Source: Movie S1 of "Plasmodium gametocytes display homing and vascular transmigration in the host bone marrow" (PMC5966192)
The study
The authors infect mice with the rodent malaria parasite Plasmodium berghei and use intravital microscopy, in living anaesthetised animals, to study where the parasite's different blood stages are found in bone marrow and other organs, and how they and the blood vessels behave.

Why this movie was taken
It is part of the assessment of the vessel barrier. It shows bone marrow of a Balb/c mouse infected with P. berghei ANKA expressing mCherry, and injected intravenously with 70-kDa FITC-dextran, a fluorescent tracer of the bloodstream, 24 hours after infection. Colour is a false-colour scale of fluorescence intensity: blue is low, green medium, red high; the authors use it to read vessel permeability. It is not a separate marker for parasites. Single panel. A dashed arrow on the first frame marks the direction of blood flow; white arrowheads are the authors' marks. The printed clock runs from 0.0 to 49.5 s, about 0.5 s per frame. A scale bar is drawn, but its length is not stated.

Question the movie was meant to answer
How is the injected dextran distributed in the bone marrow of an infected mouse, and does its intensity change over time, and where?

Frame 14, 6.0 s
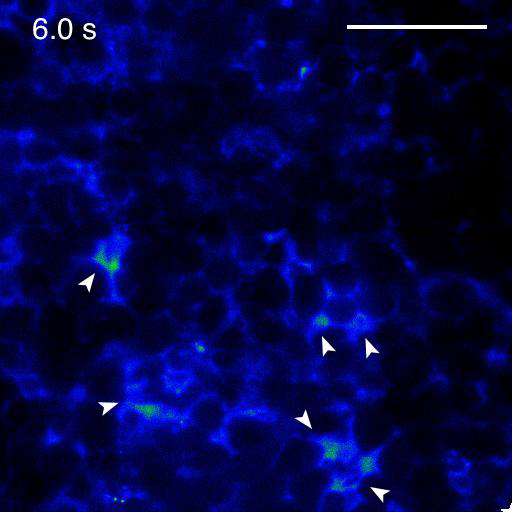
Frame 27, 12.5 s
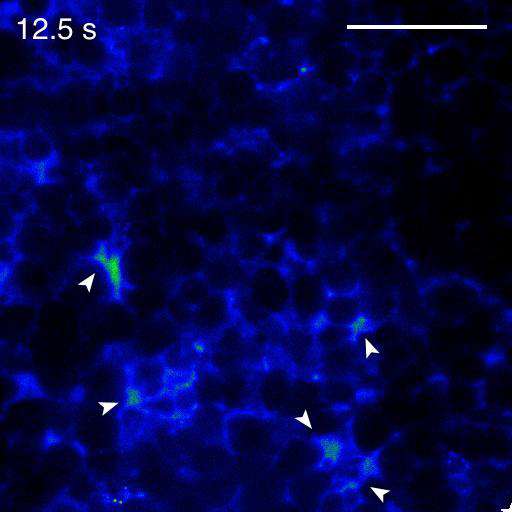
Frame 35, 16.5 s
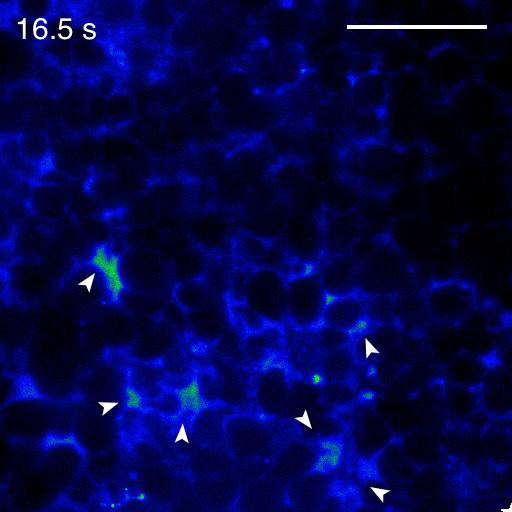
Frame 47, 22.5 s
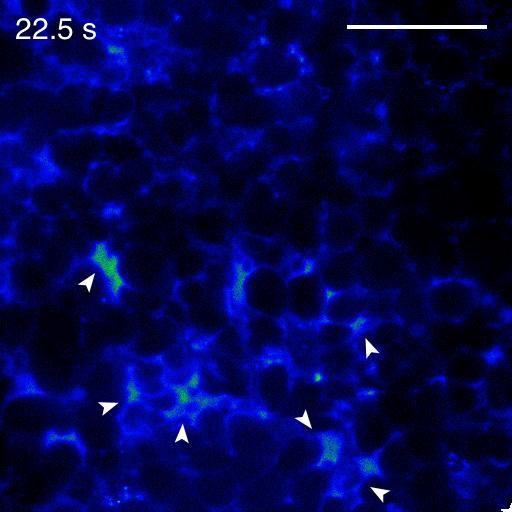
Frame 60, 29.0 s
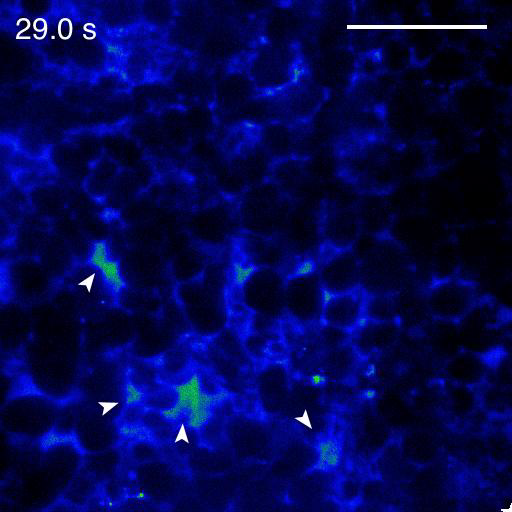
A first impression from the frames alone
Cell outlines change across the field just as the slow tracer rise begins. Between about 13 and 18 s, several distant sites change together. The lower-left pool appears. Bright seams sharpen between large dark cells at the lower-left edge. The compact spot strengthens. A large arc-shaped cell outline on the right gives way to smaller rings. A crescent appears around a cell upstream of the wedge. The marrow-wide rise was measured to begin at about 14 s. Leakage from a vessel would not be expected to change which cells are outlined. A small shift of the tissue in depth would change both the outlines and the average signal. A pressure or volume change in the marrow that moves many cells at once is the biological alternative. This bears directly on whether the rise reports permeability.

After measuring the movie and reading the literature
The marrow jolts as the tracer rise steepens
About 14–17 seconds into this one movie the imaged bone marrow jerks by less than a micrometre and settles slightly displaced, so cell outlines change in most of the field at once and the brightness gained over those seconds is not safe evidence of vessel leakage.

Injected dextran fills the gaps between marrow cells and draws each cell as a dark disc. The first reader saw many outlines change together at 13–18 s and suspected a shift of the tissue. Depth itself cannot be tested: the file has no z-stack or landmark channel, and no record of breathing. 

The coordinated change is real, in one movie and one event. Outline similarity makes its largest whole-field step at frame 32; 53 of 64 tiles show a strong step there, against at most 31 in shifted controls. It is not the only change: just 23 of 64 tiles have their largest step in frames 31–35, and 2 of 7 subregions peak there. The lower-left pool flickers rather than appearing once. 

The main cause is visible. By frame 33 the field has slid down by 4.7 pixels, about 0.7 um, then it rebounds and settles about 2 pixels away. At frame 33, 66 of 67 tiles lie at least 2 pixels lower than before; in a quiet comparison 12 of 67 do. That is displacement of the imaged tissue; whether a breath, twitch or slip produced it is untested. 

Correcting in-plane movement halves the step. Artificial jolts, including warped and larger ones, are corrected completely, while the real event leaves about twice the usual residual. A small change of depth or tilt is the likeliest reason, but only inferred. Three results count against confidence: the residual peaks just after the jolt and never returns (0 of 67 tiles); only 20 of 34 tiles carry it; and the sister dextran movie S2 has a residual step as large relative to its own background. 

For the permeability question the consequence is limited. Brightness gains about 7 of its total 23 units between frames 28–30 and 38–42, spanning the jolt, but a small gain comes earlier, a similar one comes near frames 77–82, 58 of 67 tiles brighten, and tiles whose outlines changed most brightened least. So these seconds are unsafe evidence, not disproved evidence. Leakage did not cause the jerk. A marrow pressure event is not excluded for the residual, but has no specific support. 

The paper reads growing accumulations in S1 as increased permeability, measures intensity in hand-drawn areas and describes no motion correction in the passages read. Figs 4, S2, S3 and S4 do not show the event. Motion artefacts of this kind are well known. 

Verdict: observation confirmed; in-plane displacement established, depth component likely but untested, effect on the tracer rise unproven. A caution about one movie, not new biology.

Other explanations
1. In-plane shift only, plus ordinary cell and plasma turnover: for, accounts for half of the step, and registered steps of similar relative size occur in S2; against, synthetic jolts leave no residual. 0.25. 
2. Marrow pressure/volume change rearranging cells: for, lasting residual, 0 of 67 tiles return, and bands move unequally; against, 66 of 67 tiles move one way, then partly rebound within about 1.5 s, like a jerk of the sample. Nothing here measures pressure. 0.06. 
3. Tracer leakage redrawing outlines: cannot displace 66 of 67 tiles; as cause of the step 0.02. As a contributor to the brightness rise it stays open: 58 of 67 tiles brighten and the rise starts before the jolt. 
4. Splice, duplicated frames or display scaling: displacement ramps over four frames and partly reverses, clock continuous. 0.02. 
5. Flicker of flowing plasma gaps: real in the lower-left pool but cannot synchronise 53 of 64 tiles.

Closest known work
Nearest: PMC7187339 (opened at passages), review: small in-plane or axial disturbances in intravital imaging give false positives. Same principle; does not treat this movie. PMC3543396 (opened at passages): breathing, heartbeat, muscle and vascular tone corrupt frames, detected by dissimilarity to a reference; nearly the same test, in brain, cord, nerve and gut. PMC6037484 (opened at passages): physiological motion correction; lateral correction alone is insufficient for three-dimensional motion. PMC7156750 (opened at passages): intravenous 70-kDa dextran reportedly leaks into marrow with time, so some interstitial gain is expected. PMC5966192 (source, opened at passages): does not report it. Left as new: only the location and size of one motion event in this published movie.

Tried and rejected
Recovery of similarity as proof of depth change: lower-right raw similarity returns (0.64 to 0.89), but after registration 0 of 67 tiles recover, so that was in-plane rebound. Brightness jumps coupled to decorrelation: weak (rho 0.23, 2% of circular shifts as large), signed version absent. Similarity loss predicting brightness rise by tile: opposite sign (rho -0.29). Break in the mean at 14 s: two-slope fit puts it at f17–20, so the rise does not begin at the jolt. Uncorrected warping as source of the residual: warped and enlarged synthetic jolts register away. S2 red channel as depth landmark: moving parasites and weak texture, unusable.

